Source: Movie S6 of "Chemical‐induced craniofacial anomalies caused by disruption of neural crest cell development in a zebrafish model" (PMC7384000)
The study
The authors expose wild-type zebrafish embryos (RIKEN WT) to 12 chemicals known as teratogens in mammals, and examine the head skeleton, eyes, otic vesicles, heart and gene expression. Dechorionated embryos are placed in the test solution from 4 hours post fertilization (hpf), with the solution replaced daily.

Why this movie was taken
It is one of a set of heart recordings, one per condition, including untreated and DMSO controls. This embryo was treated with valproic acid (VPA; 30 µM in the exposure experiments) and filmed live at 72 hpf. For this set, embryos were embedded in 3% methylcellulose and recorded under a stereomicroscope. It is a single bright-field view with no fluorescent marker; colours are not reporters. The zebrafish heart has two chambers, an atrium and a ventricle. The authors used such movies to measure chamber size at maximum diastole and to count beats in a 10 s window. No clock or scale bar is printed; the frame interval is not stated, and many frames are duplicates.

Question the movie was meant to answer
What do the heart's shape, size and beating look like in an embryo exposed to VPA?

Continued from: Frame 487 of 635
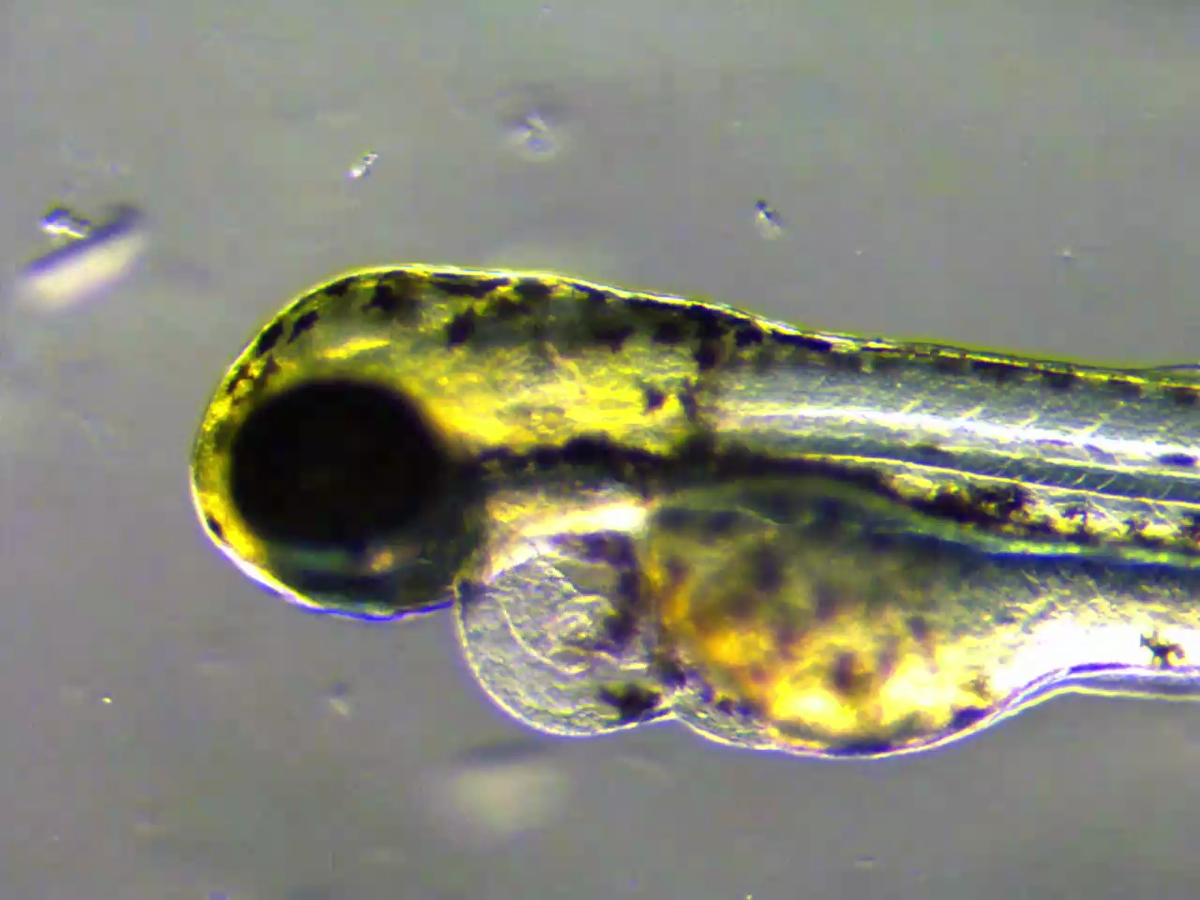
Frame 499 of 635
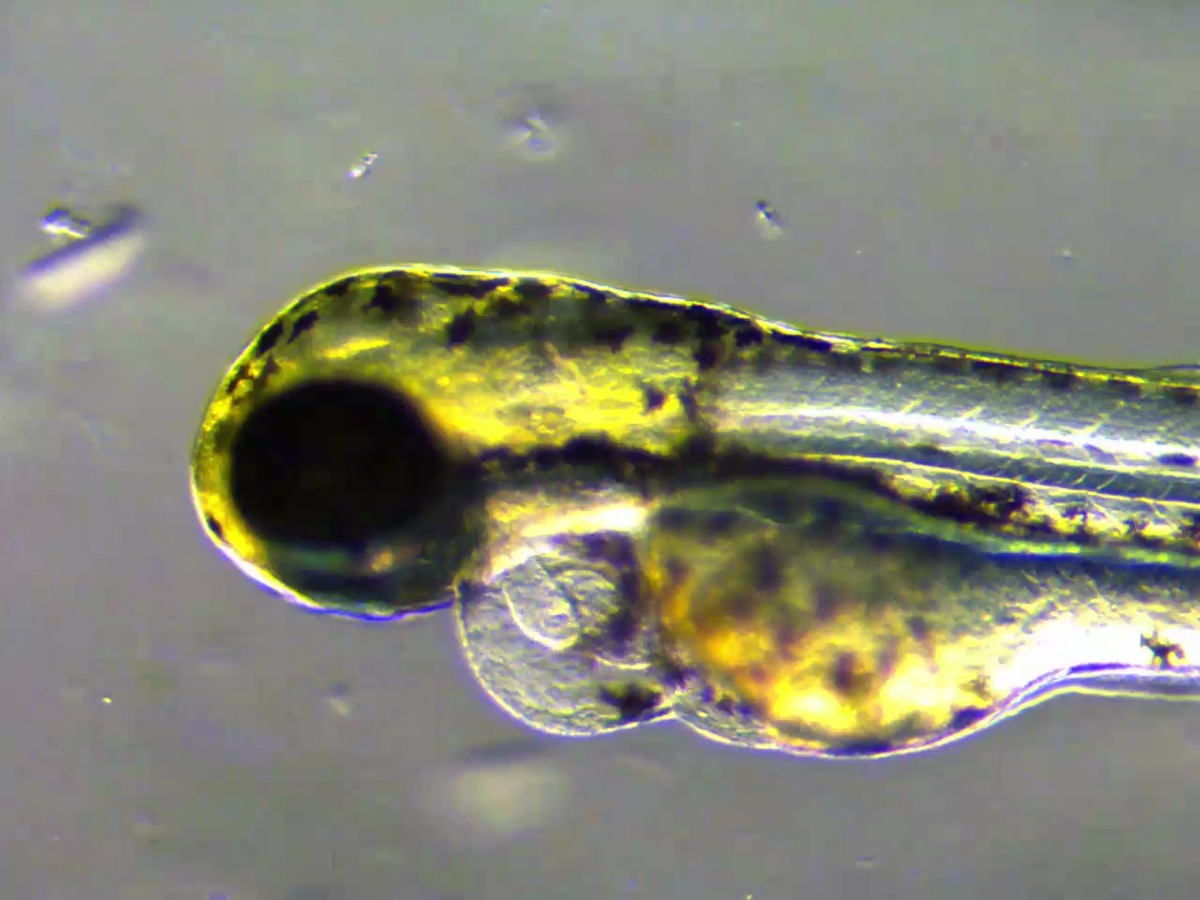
The heart moves from complete filling into early-to-mid ventricular systole, and the ventricle first shortens along its length. While the atrium stays crumpled, the ventricle holds its full oval, consistent with the atrioventricular delay inferred earlier. Then the ventricular tip pulls back toward the outflow end, leaving a clear gap between itself and the venous inlet, while the upper part of the oedema-facing wall hardly moves. The tip's rim becomes thick and bright, probably as cardiomyocytes shorten around a lumen that is still open. Early emptying thus combines shortening with narrowing, with most of the side-to-side collapse still to come.

The atrium rounds out and reaches the dorsal wall again as the ventricle contracts, and the bent tissue at its inlet flattens. Venous refilling fits, but a leaking atrioventricular canal could also contribute; no valve leaflets or blood stream are resolved. This phase matches frame 425, two beats earlier, so the pattern remains regular in this valproic acid-exposed embryo, with the oedema unchanged.

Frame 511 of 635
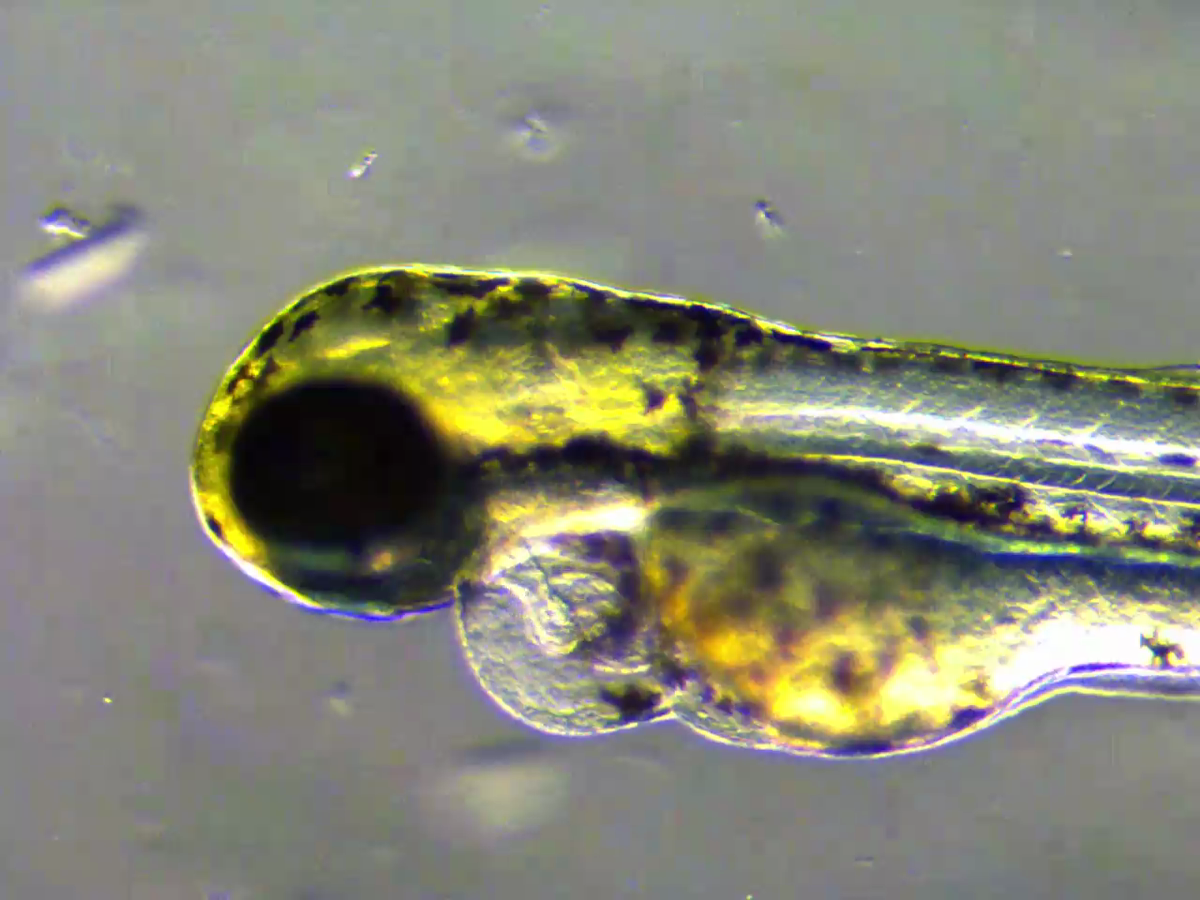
The ventricle finishes systole in this interval, switching from shortening to sideways collapse. Its tip barely retracts further, while the oedema-facing wall straightens and then bends inward in successive steps, until the open oval of frame 499 has become a thick, folded band with little visible lumen. The inward bend is deepest along the middle of that wall. The outflow end stays in place, giving the band an S-like curve, as expected if the outflow tract anchors one end while cardiomyocytes shorten between it and the tip. Whether the outflow tract swells with ejected blood can't be resolved.

The atrium stays rounded against the dorsal wall and its folds shift toward the ventricle and yolk, consistent with continued venous refilling. The same shape appeared at frame 437, two beats earlier, so this two-stage emptying, first shortening and then collapse of the outer wall, repeats reliably. In this valproic acid-exposed embryo, regular contraction continues without visible weakening, and the pericardial oedema is unchanged.

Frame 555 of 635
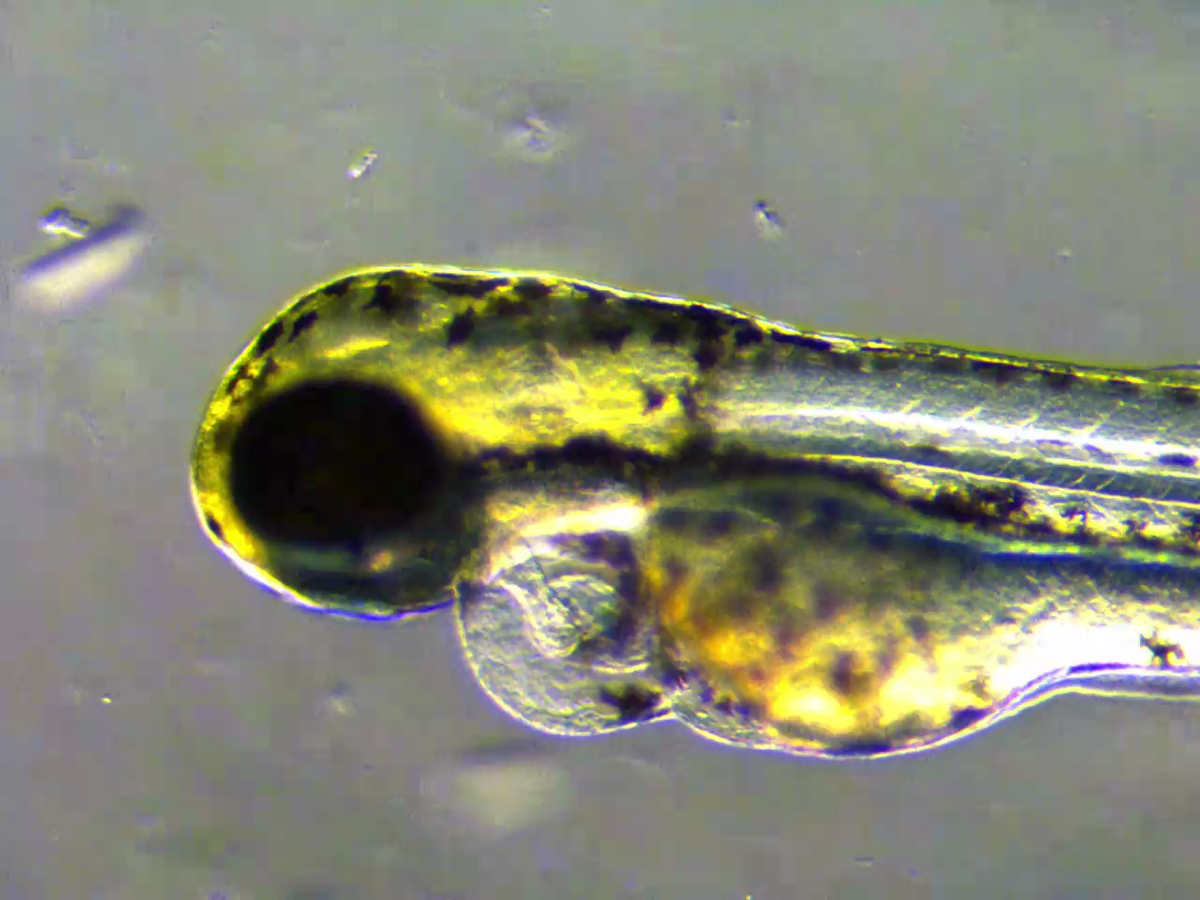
The heart completes a little more than one beat and ends with the ventricle closed and the atrium near the start of its next contraction; neither chamber shows a lasting change. The ventricle, still shut early on, fills broadly as the atrium crumples, narrows progressively while the atrium rebounds, then closes to the same folded band. Its outflow end, tip and outer-wall bend regain nearly the same positions as at frame 511, so emptying reaches a similar endpoint each beat, as expected if pacemaking, conduction and myocardial calcium cycling stay regular, though none is measured.

The atrium is slightly rounder than at frame 511, but it still touches the dorsal side and its inlet tissue is still curved. It therefore looks full and stretched by venous return and has not yet begun to tighten, unlike at frames 413 and 449, where the inlet tissue had straightened. The ventricle is only slightly plumper, so little visible ventricular filling precedes atrial emptying.

The pericardial oedema is unchanged, so in this valproic acid-exposed embryo it is a standing fluid imbalance that does not vary with each beat; its cause stays open.

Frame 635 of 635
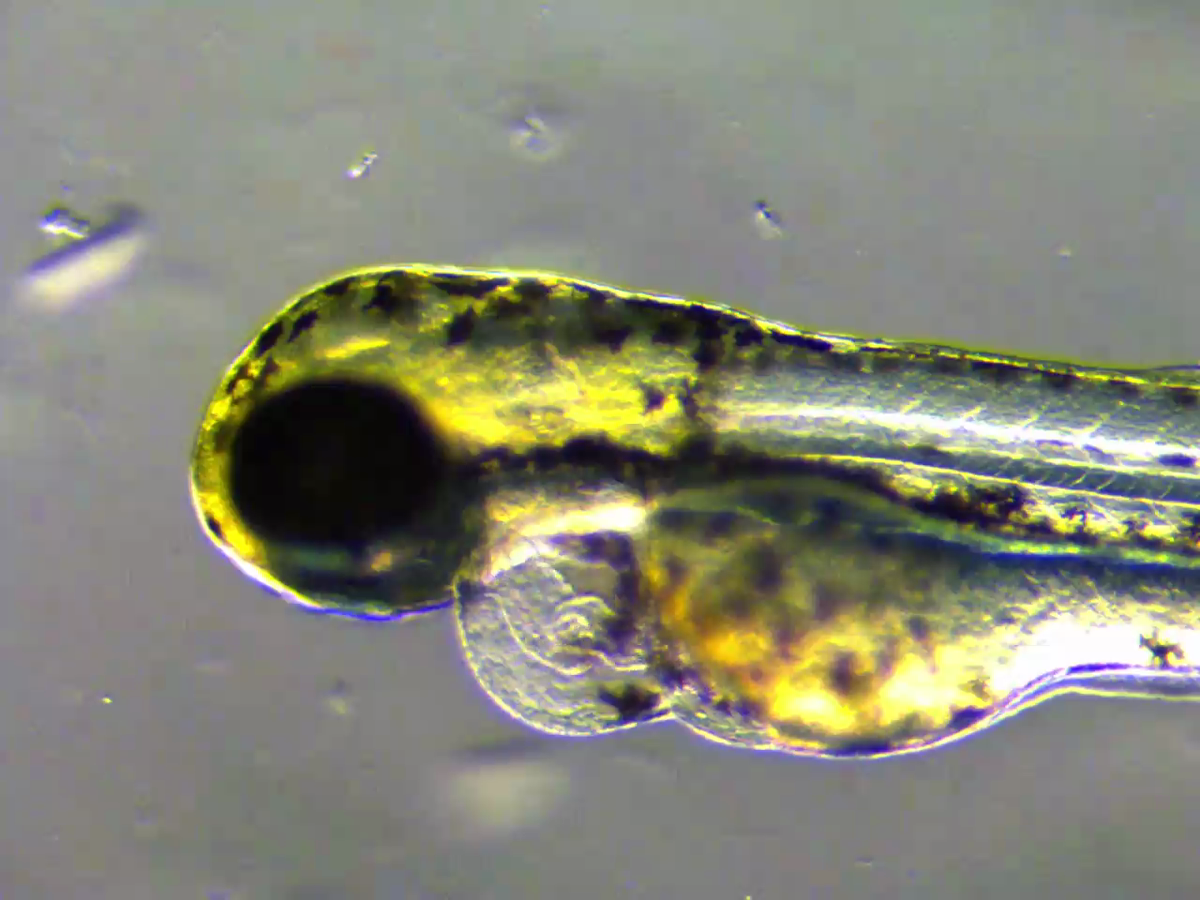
The recording ends with the heart at the same handover seen at frames 377, 451 and 487: the atrium has emptied and the ventricle is full. The atrium is a crumpled knot drawn away from the dorsal wall, while the ventricle's thin outer wall bows into the oedema fluid. Over the last beat, the atrium regains its rounded profile while the ventricle is still broad, consistent with early refilling from the veins, though backflow from the ventricle isn't excluded. The ventricle then shortens, closes to a folded band and stays closed until the atrium contracts again. Both chambers' walls are smeared just before filling completes, so they move together and fast.

The spacing since those earlier matches again averages 36 to 37 frames per beat, fitting a regular pacemaker. In this valproic acid-exposed embryo, the lasting visible abnormalities are therefore pericardial oedema around a two-chambered, well-coordinated heart, and chambers that stay pale through every beat. Untreated and DMSO embryos instead show haemoglobin-coloured blood pulsing through the atrium. The pale chambers fit a shortage of circulating red cells, from too few being made, pooling elsewhere or poor forward flow. The beat is also nearly twice as long in frames as in those recordings, so the rate is probably low. Valve leakage, vessel leakiness or a small stroke volume could lie behind the oedema; chamber size was not compared.

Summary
The atrium fills, contracts and fills the relaxed ventricle, which then contracts toward the outflow tract. This valproic acid-exposed heart repeats that sequence about 17 times, so pacemaking and one-to-one conduction look intact. Beats average 36.4 frames from frame 48 onward, mostly within 2 frames and at most about 4 from that mean, as expected with repeated images. The one longer interval contains a frozen stretch (frames 11–25, whole picture held), so it is not evidence of a missed beat.

In each cycle the atrium crumples off the dorsal wall as the ventricle opens abruptly (frames 377, 451, 487, 635). The atrium then refills while the ventricle shortens and narrows (frames 425–437, 499–511). The ventricle stays a folded band until the next atrial contraction (frames 413, 449). Marked pericardial oedema is present from frame 1 and does not visibly change. Near-complete ventricular narrowing argues against gross contractile failure. No haemoglobin-coloured blood is visible in the chambers, so low output, few red cells or valve leakage remains possible.

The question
The movie answers partly. Shape: the heart has two distinct chambers lying beside each other, so looping has at least partly occurred, inside a strongly swollen pericardium (frames 1, 487, 635); untreated and DMSO embryos have a shallow pericardial contour. Frame 1's narrow ventricle is a contracted phase and not a fixed string-like heart. Size: frames 377, 487 and 635 show the ventricle near maximum diastole, while the atrium is fullest when the ventricle is closed. Control chambers are too hidden by overlying tissue for a fair comparison, so neither can be called small or large. Beating: it is regular and coordinated, and probably slow. A beat spans 36.4 frames, against 18.6 in the untreated and 20.8 in the DMSO recording, so the rate is little more than half of theirs if the frame interval is the same, which is not stated. Other valproic acid studies in zebrafish report lower heart rate and pericardial oedema (PMC11678182). One embryo cannot show that valproic acid caused either.

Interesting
First, the heart looks almost bloodless. The filled ventricle is as colourless as the oedema fluid, while blood colour pulses through the atrium and marks the venous inlet in both controls. Too few red cells, pooling elsewhere or poor forward flow could explain it. I am fairly sure of the absence, though thin blood could escape this imaging; the cause is open. Labelled red cells, a haemoglobin stain and tail-vessel imaging would separate these.

Second, the ventricle hardly opens before the atrium contracts (frames 449–451). Beforehand the full atrium's dorsal wall and inlet tissue drift ventrally together, so it seems to shift or keep filling, not empty early. Dependence on atrial systole may be normal, since older zebrafish also fill mainly this way (PMC5278526); delayed relaxation is another possibility. High-speed and calcium imaging against controls would test this.

Third, the ventricle empties in two stages, tip and atrium-facing side first, oedema-facing wall later (frames 27–35, 425–437, 499–511). Activation order, regional cardiomyocyte shape or tethering could explain it. I am fairly sure of the pattern, though one side view could distort it. Light-sheet imaging with voltage reporters would help.

Fourth, the swelling is most obvious around the heart despite vigorous contraction. Regurgitation, low stroke volume, leaky vessels or a pericardial defect could explain it; confidence in any cause is low. The large yolk and missing jaw protrusion, compared with controls, also suggest delayed or altered development overall. Flow imaging, tracer leakage and earlier time points would help.

